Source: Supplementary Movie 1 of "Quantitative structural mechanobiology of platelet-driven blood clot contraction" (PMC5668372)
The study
The authors make clots from platelet-rich plasma of healthy human donors by adding calcium chloride and thrombin in a glass-bottom dish. They image the platelets and the fibrin network together by time-lapse confocal z-stacks over 30 to 50 min, and also measure whole clots in a rheometer, with and without inhibitors of platelet myosin or of the platelet integrin that binds fibrin.

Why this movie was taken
It is part of the basic description at the smallest scale, one platelet (or possibly a small platelet aggregate) and the fibrin fiber it is attached to. No inhibitor is mentioned for this movie. Platelets are loaded with calcein (green); fibrin is labelled with Alexa Fluor 594 fibrinogen (red). Yellow or orange is where the two colours overlap in the image. Single panel, 17 frames, strongly enlarged view of a small region, 40x water immersion objective. No clock or scale bar is visible in the two frames checked; the frame interval is not stated.

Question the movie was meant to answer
How do a platelet and the fibrin fiber it is attached to behave over time, in shape, position and relation to each other?

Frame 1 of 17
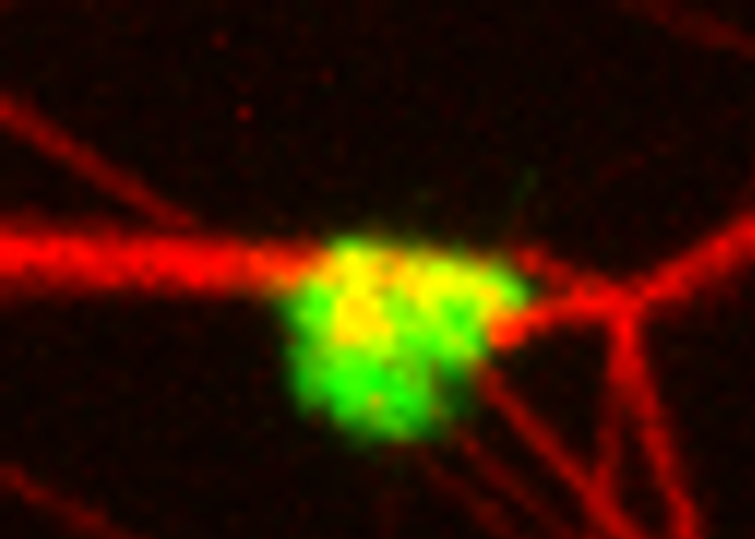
A thrombin-activated platelet, probably a single cell, sits at a junction of the fibrin network that it can load mechanically. In such clots, thrombin cleaves fibrinogen into fibrin that polymerizes into branching fibers, and it also activates platelets through protease-activated receptors. Activated integrin αIIbβ3 binds fibrin outside the cell and couples, through talin and kindlin, to actin inside, where non-muscle myosin IIA generates force [PMC8394358]. In other work, platelets extend filopodia, grip fibers and pull them toward the body hand over hand, which densifies the network and gathers fibrin on the cell [PMC10449797]. With no inhibitor mentioned, this movie asks what one such unit does to its fiber, and to its own shape, over time.

The platelet is already attached and still holds calcein, so its membrane is largely intact. Its lobed body bulges to one side of a thick fiber or bundle. Several thinner fibers leave the bulge toward the same side, and run to the fibers below a nearby branch point, where the thick fiber bends. Fibrin signal overlaps the calcein along the fiber's line and in a patch over the body, suggesting close contact or some fibrin already gathered there, though overlap in depth could look the same. A faint calcein-positive strand on the side away from the bulge may be a filopodium. The straight fibers are compatible with tension, but one frame cannot show that the platelet is pulling.

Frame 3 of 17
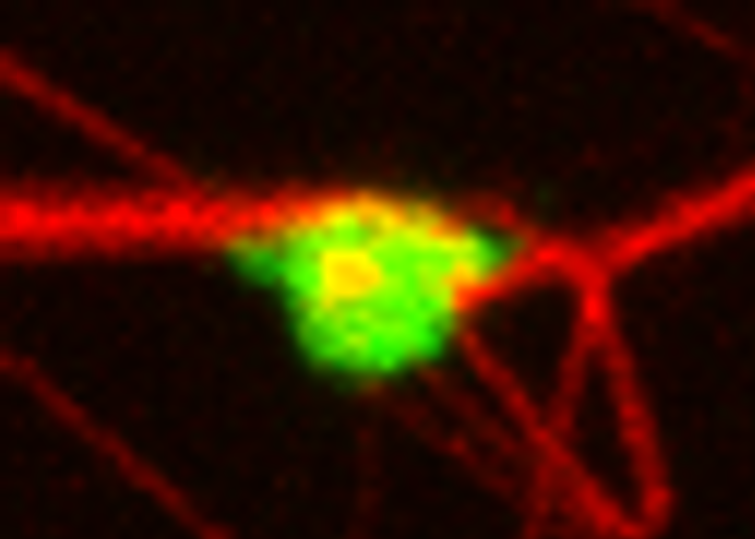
The platelet is drawing its body up against the thick fiber while spreading along it, the first visible shape change. The bulging lobes have merged into a shorter, more compact body. Tapered calcein-positive extensions reach along the fiber from both ends; both had already formed a frame earlier, and since then the one toward the branch point has begun to shorten while the opposite one has thickened. Finer, probably filopodial strands project from the same corners, one of them along a thin fiber that meets the bundle. Actin-driven protrusion with new αIIbβ3 contacts, plus myosin IIA contraction of the body, would probably produce this, though rotation of the platelet could contribute.

The network is also moving. The fiber on the platelet's free side has come closer to the thick bundle, and the convergence of the branching fibers has moved toward it, as expected if fibrin is being pulled in. But platelet and bundle also shift together, so contraction elsewhere in the clot or drift may contribute. The link to the branch point has become kinked without clearly shortening. The fibrin patch on the body persists, now compact and separate from the fiber line, favouring locally gathered fibrin without proving it.

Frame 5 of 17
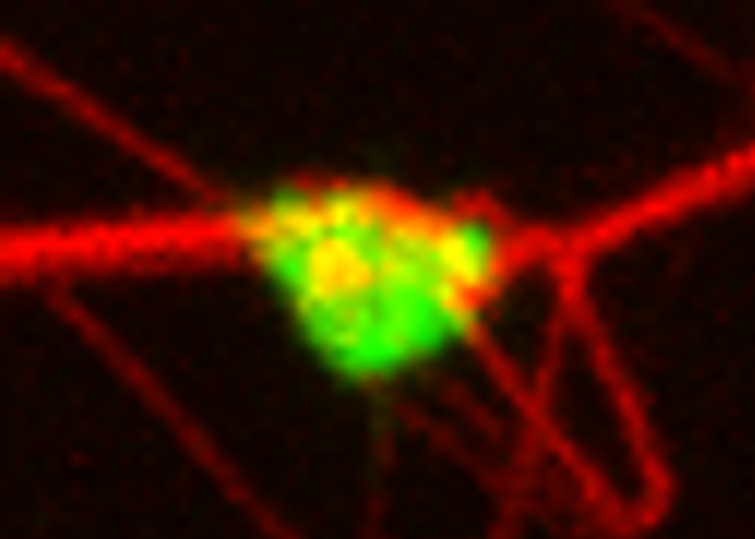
Fibrin is now closing on the platelet from both sides, probably because the cell is reeling it in. The branch point has moved closer and its kinked link to the platelet, which had not clearly shortened before, is now distinctly shorter. On the opposite side, a thin fiber that meets or crosses the thick bundle has moved toward the cell along its whole visible length. Because the body stays nearly in place while the two sides converge, drift alone cannot explain this. Neighbouring platelets or motion in depth may still contribute.

The tapered extensions have become shorter and blunter, and calcein now overlaps the bundle where it enters the body. Retraction of protrusions that hold fibrin through αIIbβ3, driven by actomyosin, would probably produce both changes. Fibrin is also bunched beside the body near the branch-point side, perhaps as slack from fiber already pulled in.

From the free side, a faint calcein-positive strand appears and persists along the line of a thin fiber, probably a new filopodium. Protrusion and retraction thus seem to run at the same time.

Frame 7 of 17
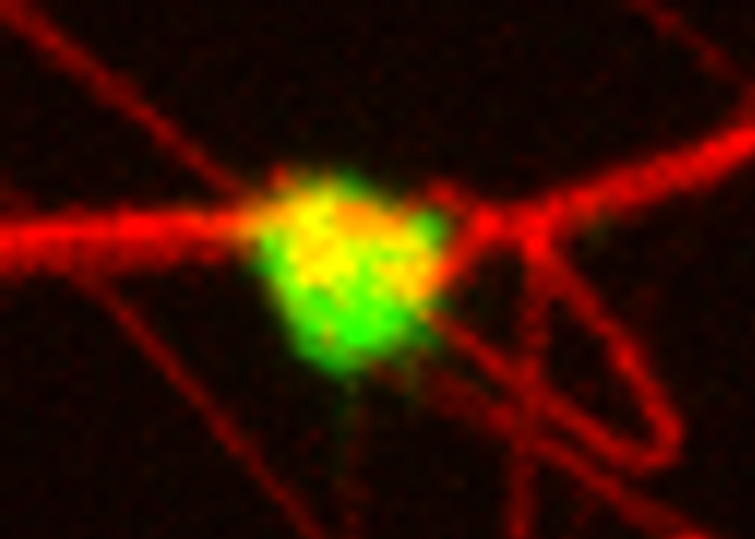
The platelet is rounding up while fibrin keeps moving inward. Its body narrows steadily along the bundle, mainly by retracting from the branch-point side, and the tapered outline largely disappears. Meanwhile, the branch point and the opposite thin fiber, which appears to cross the bundle rather than end on it, keep converging on the cell. The exposed link to the branch point does not shorten further, because the cell margin withdraws about as fast as the branch point advances. Fibrin previously bunched beside the body now runs as an angled strand into this link, so it may have been drawn out under load rather than lying as slack.

The separate fibrin patch and fiber line have merged into a broad overlap zone on the bundle side, leaving calcein alone on the free side. Myosin IIA contraction, gathering αIIbβ3-bound fibrin against the cell, would probably do this, though overlap in depth remains possible. The fiber loop below the branch point also swings toward the bundle, so rearrangement reaches fibers beyond the body.

The free-side filopodium persists, and other thin calcein-positive strands project beside the incoming bundle and, more faintly, from the branch-side flank. Exploration of neighbouring fibers therefore probably continues as the body contracts.

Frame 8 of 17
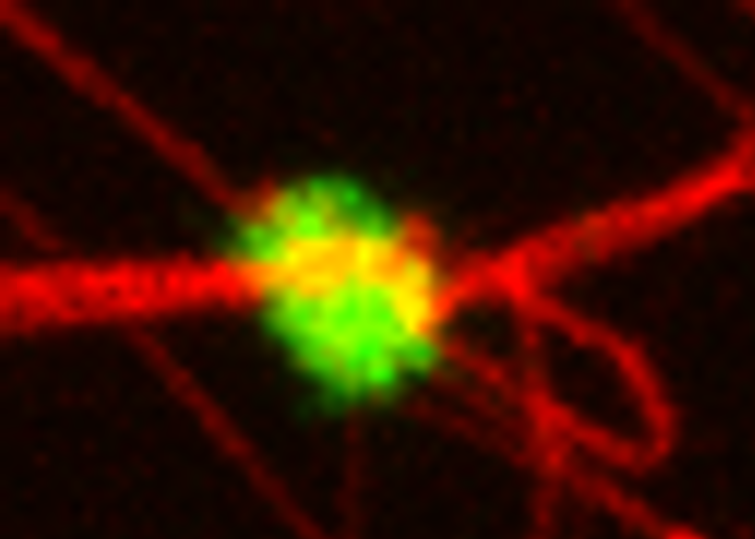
The platelet's contact with its main fiber is being rearranged: in one step the thick bundle sweeps toward the former free side much farther than the body moves. It now crosses the middle of the cell, which has lengthened across the bundle and shows calcein-only regions on both sides. Overlap narrows from a broad zone to a band along the bundle, plus the branch-point margin. Rolling or wrapping around the fiber would produce this, probably through turnover of αIIbβ3 contacts under actomyosin load, though movement in depth remains possible. The thin fiber that met the bundle beside the cell now ends on the platelet flank, suggesting its own attachment there.

The branch point moves the same way and closer, so its link shortens again, and the loop below becomes smaller and bowed, probably as tension in it falls.

The thin fibers on the bundle-entry side hardly move while the bundle sweeps past them, so this step is local to the platelet and its main fiber rather than drift of the field. The free-side filopodium is no longer detectable, so it has probably retracted or left the imaged depth.

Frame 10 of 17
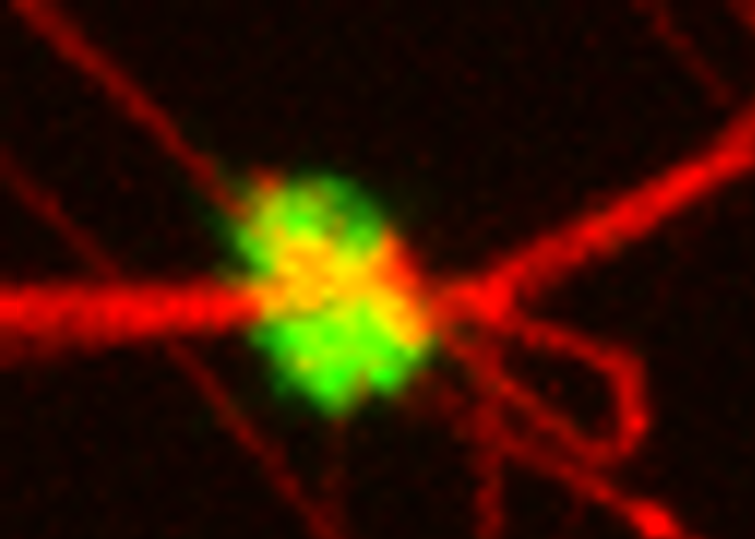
The platelet sends a slender filopodium among the branch-side fibers, and the network there moves inward. The protrusion reaches nearly one body width past the margin, toward the strands below the branch point, and remains, fainter, in the next frame. In other work, filopodia grip fibrin and pull it toward the body hand over hand [PMC10449797]; that is a likely function here, though no grip is resolved.

The branch point, loop and lower fibers all move toward the body, which itself shifts a shorter distance the same way, and the link to the branch point shortens a little more. The fibers below the branch point travel farthest, so the loop is carried inward. Meanwhile the thick fiber beyond the branch point becomes longer, straighter and more steeply angled to the incoming bundle, as expected if load passes through the junction, though contraction elsewhere could also stretch it.

The small fibrin knot at the branch-side margin becomes a dense band lying against the cell. Myosin IIA pulling on αIIbβ3-bound fibrin would probably pack it there. The body remains set across the bundle and narrows at its waist, perhaps by local cortical tension. The opposite thin fiber, after holding its line, now shifts toward the cell, while the bundle has stopped sweeping relative to it. Short strands beside the upper thin fiber are probably further filopodia.

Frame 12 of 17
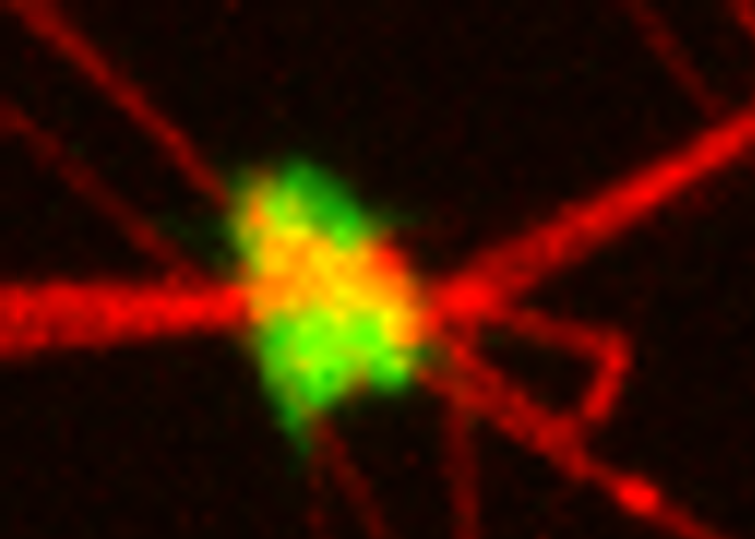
The platelet now appears to engage the opposite thin fiber, and its shape changes again. That fiber first sweeps up to the cell: its upper segment closes on the flank where the bundle enters, while its lower segment shifts abruptly and now leaves from under the body's lower end. Both segments approach a nearly stationary body, so convergence from this side is now well supported, though the fiber may only pass above or below the cell. Afterward, the body lengthens across the bundle as its lower end draws out into a calcein-positive taper near the captured segment. Actin-driven protrusion along new αIIbβ3 contacts, or membrane stretched by a loaded attachment, could produce this.

On the branch side, hauling continues: the junction comes closer and its link shortens further. The loop tightens into an angular shape, and its lower arm merges with the neighbouring fiber, early on. This probably shows fibers being packed together as the network is drawn in, though overlap in depth remains possible. The long branch-side filopodium shortens over the same frames, and a new slender one then points toward a lower thin fiber, so the cell probably retracts one hold while reaching for another.

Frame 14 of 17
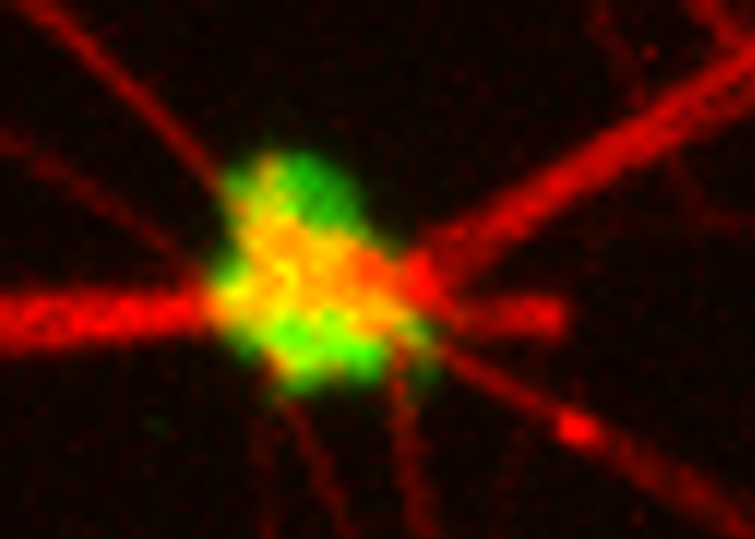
The branch point comes right up to the platelet's margin, so that nearly all of the exposed link is consumed. Little happens at first, then the network jumps inward: a bright fibrin spot on the lower branch serves as a natural marker and moves about four times as far as the body, ending about 15% closer to the cell's centre. This supports real hauling, although part of the motion is a sideways swing shared with the thick fiber beyond the junction.

In the same step the loop collapses. Its arms appear to fold together into a short, thick stub, which carries about twice the fibrin signal of a single arm across its width, while the neighbouring lower branch thins to a single straight strand. A weak fiber-fiber contact probably gave way under load, although rotation out of the plane could look similar. This makes the earlier merging of the loop's lower arm with that branch more likely overlap or weak adhesion than lasting packing.

The lower calcein taper first broadens into a blunt lobe, then retracts, while the cell bulges along the incoming bundle and a small tip appears near the lower branch. Protrusion and actomyosin retraction thus probably continue at different fiber contacts, as fibrin overlap spreads across the body. In the middle frame, another calcein-positive object, probably a platelet, touches the edge of the view on the branch side.

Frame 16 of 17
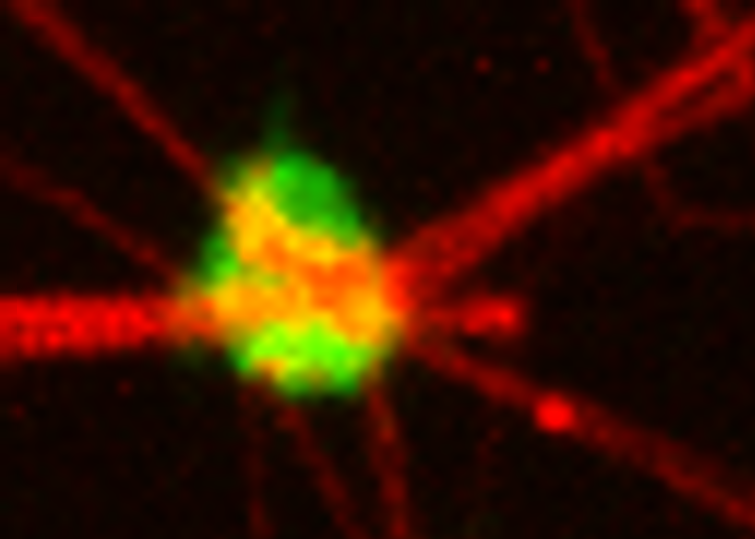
The platelet and the fibrin packed at its branch side now move largely as one unit, with only modest further hauling. First the small tip near the lower branch retracts, with little inward movement of the network. Then the cell, the thick bundle, the bright fibrin spot and thin fibers on both sides of the cell shift in a common direction by broadly similar amounts, so wider clot contraction or drift explains much of this step. Beyond that shared shift, the branch-side margin withdraws and the folded stub gains on the body by roughly 15% of the platelet's short width, while the bright spot hardly gains. With almost no exposed link left to reel in, αIIbβ3-bound fibrin may be carried on an actomyosin-contracting cortex.

The cell's outline becomes smoother, but its projected area does not shrink, because its opposite edge extends toward the incoming bundle. Short calcein-positive tips appear at its upper free end, and then one slender extension stands out there, probably an actin-based filopodium probing a space with no resolved fiber. Faint calcein also extends along the incoming thick bundle, possibly as membrane spreading on fibrin. Contraction and exploration thus continue together at different cell edges.

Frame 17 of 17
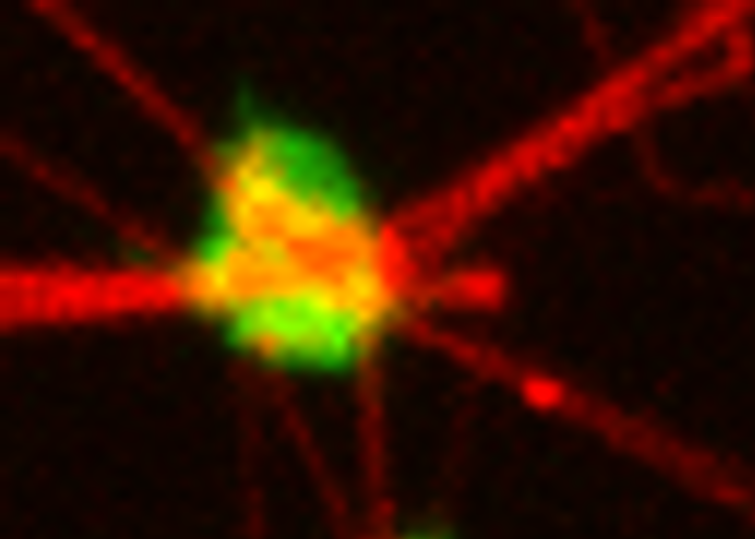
The platelet and its fibrin still move mainly as one unit, with little further hauling at this contact. Cell body, thick bundle, folded stub, bright fibrin spot and even distant thin fibers shift in nearly the same direction by similar amounts, so clot-scale contraction or drift explains this step better than local reeling. The stub and spot gain only slightly on the cell margin. The platelet probably still holds tension through αIIbβ3 and actomyosin, but with the junction packed into a dense band at its edge, little slack remains.

Cell edges keep changing. The slender tip at the free end is shorter and emerges closer to the upper thin fiber, so the probable filopodium has retracted and swung, or been replaced. A new thin protrusion reaches out near the opposite thin fiber and a fainter one near the thick fiber beyond the junction, so the cell probably still explores its fibers. Where the thick bundle enters, the faint calcein that lay beside it withdraws and calcein-fibrin overlap becomes stronger and more compact, favouring consolidation of that contact.

Another calcein-positive object enters beside the lower thin fibers, probably another platelet. It could share this network and its load, though no direct link is resolved.

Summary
An activated platelet works as a contractile hub in fibrin. In other work, integrin αIIbβ3 links fibrin to actin, non-muscle myosin IIA pulls [PMC8394358], and filopodia haul fibers in hand over hand [PMC10449797]; neither molecule is labelled here. The interval is unstated, so times are frame numbers.

At frame 1, the lobed cell bulged to one side of a thick fiber. By frames 2–3 it had become compact and spread tapered extensions along the fiber, which shortened by frame 5 as the branch point approached. The cell rounded up by frame 7, then lengthened across the bundle at frame 8, when the bundle swept to cross its middle. A long filopodium reached the branch-side fibers at frame 9, and through frame 10 the branch point and loop moved in farther than the body shifted. By frame 12 an opposite thin fiber had closed on its flank. Between frames 12 and 14 the junction reached the cell margin and the loop folded into a stub. From frame 15 to 17, cell and packed fibrin moved mainly together, although small protrusions still changed.

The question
This movie answers the question partly. The platelet stays attached while changing from lobed to rounded to elongated across its fiber, with transient extensions and filopodia. It drifts by more than half its length, whereas fibers converge on it: the branch point closes in over frames 1, 5, 10 and 14. The thick fiber first straightens, then kinks at the junction, from a bend of about 15° at frame 7 to 35–45° at frames 14–17. Fibrin signal over the body rises about 40% from frame 8 to 17, while the whole field gains only about 6%, so fibrin gathers at the cell. The step from frame 13 to 14 shows hauling best, because the bright fibrin spot moves about four times as far as the cell. Shared drift (frames 1–3 and 15–17) limits absolute positions. The movie shows convergence of fibers on the platelet, but not force, myosin or integrin dependence, rates, or whether overlapping fibrin lies on, under or inside the cell. The authors call it an individual platelet; the images alone do not prove that.

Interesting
First, the loop collapsed abruptly into a persistent stub (frames 13–14), while the neighbouring branch thinned to one strand. The stub carries about twice the signal of one loop arm, as expected if two arms folded together. A weak fiber-fiber contact may have failed. Confidence is moderate, as rotation in depth could look similar. Faster z-stacks, with and without factor XIII crosslinking, would test this.

Second, the platelet went from hanging beside its bundle to straddling it (frames 7–8), while neighbouring thin fibers stayed in place. It may roll or wrap around fibrin by renewing contacts. The changed relation is clear, the mechanism uncertain. Three-dimensional membrane imaging with labelled αIIbβ3 or talin could separate rolling from wrapping.

Third, the fiber beyond the branch point looked like parallel strands by frames 14–17, meeting at a small loop near the edge of view. Hauling may bring separate fibers side by side, stiffening the path that carries load. Confidence is low, because the loop may simply have moved into view or into the imaged depth. Super-resolution tracking of photobleached marks, with and without myosin inhibition, would test whether strands converge under platelet pull.

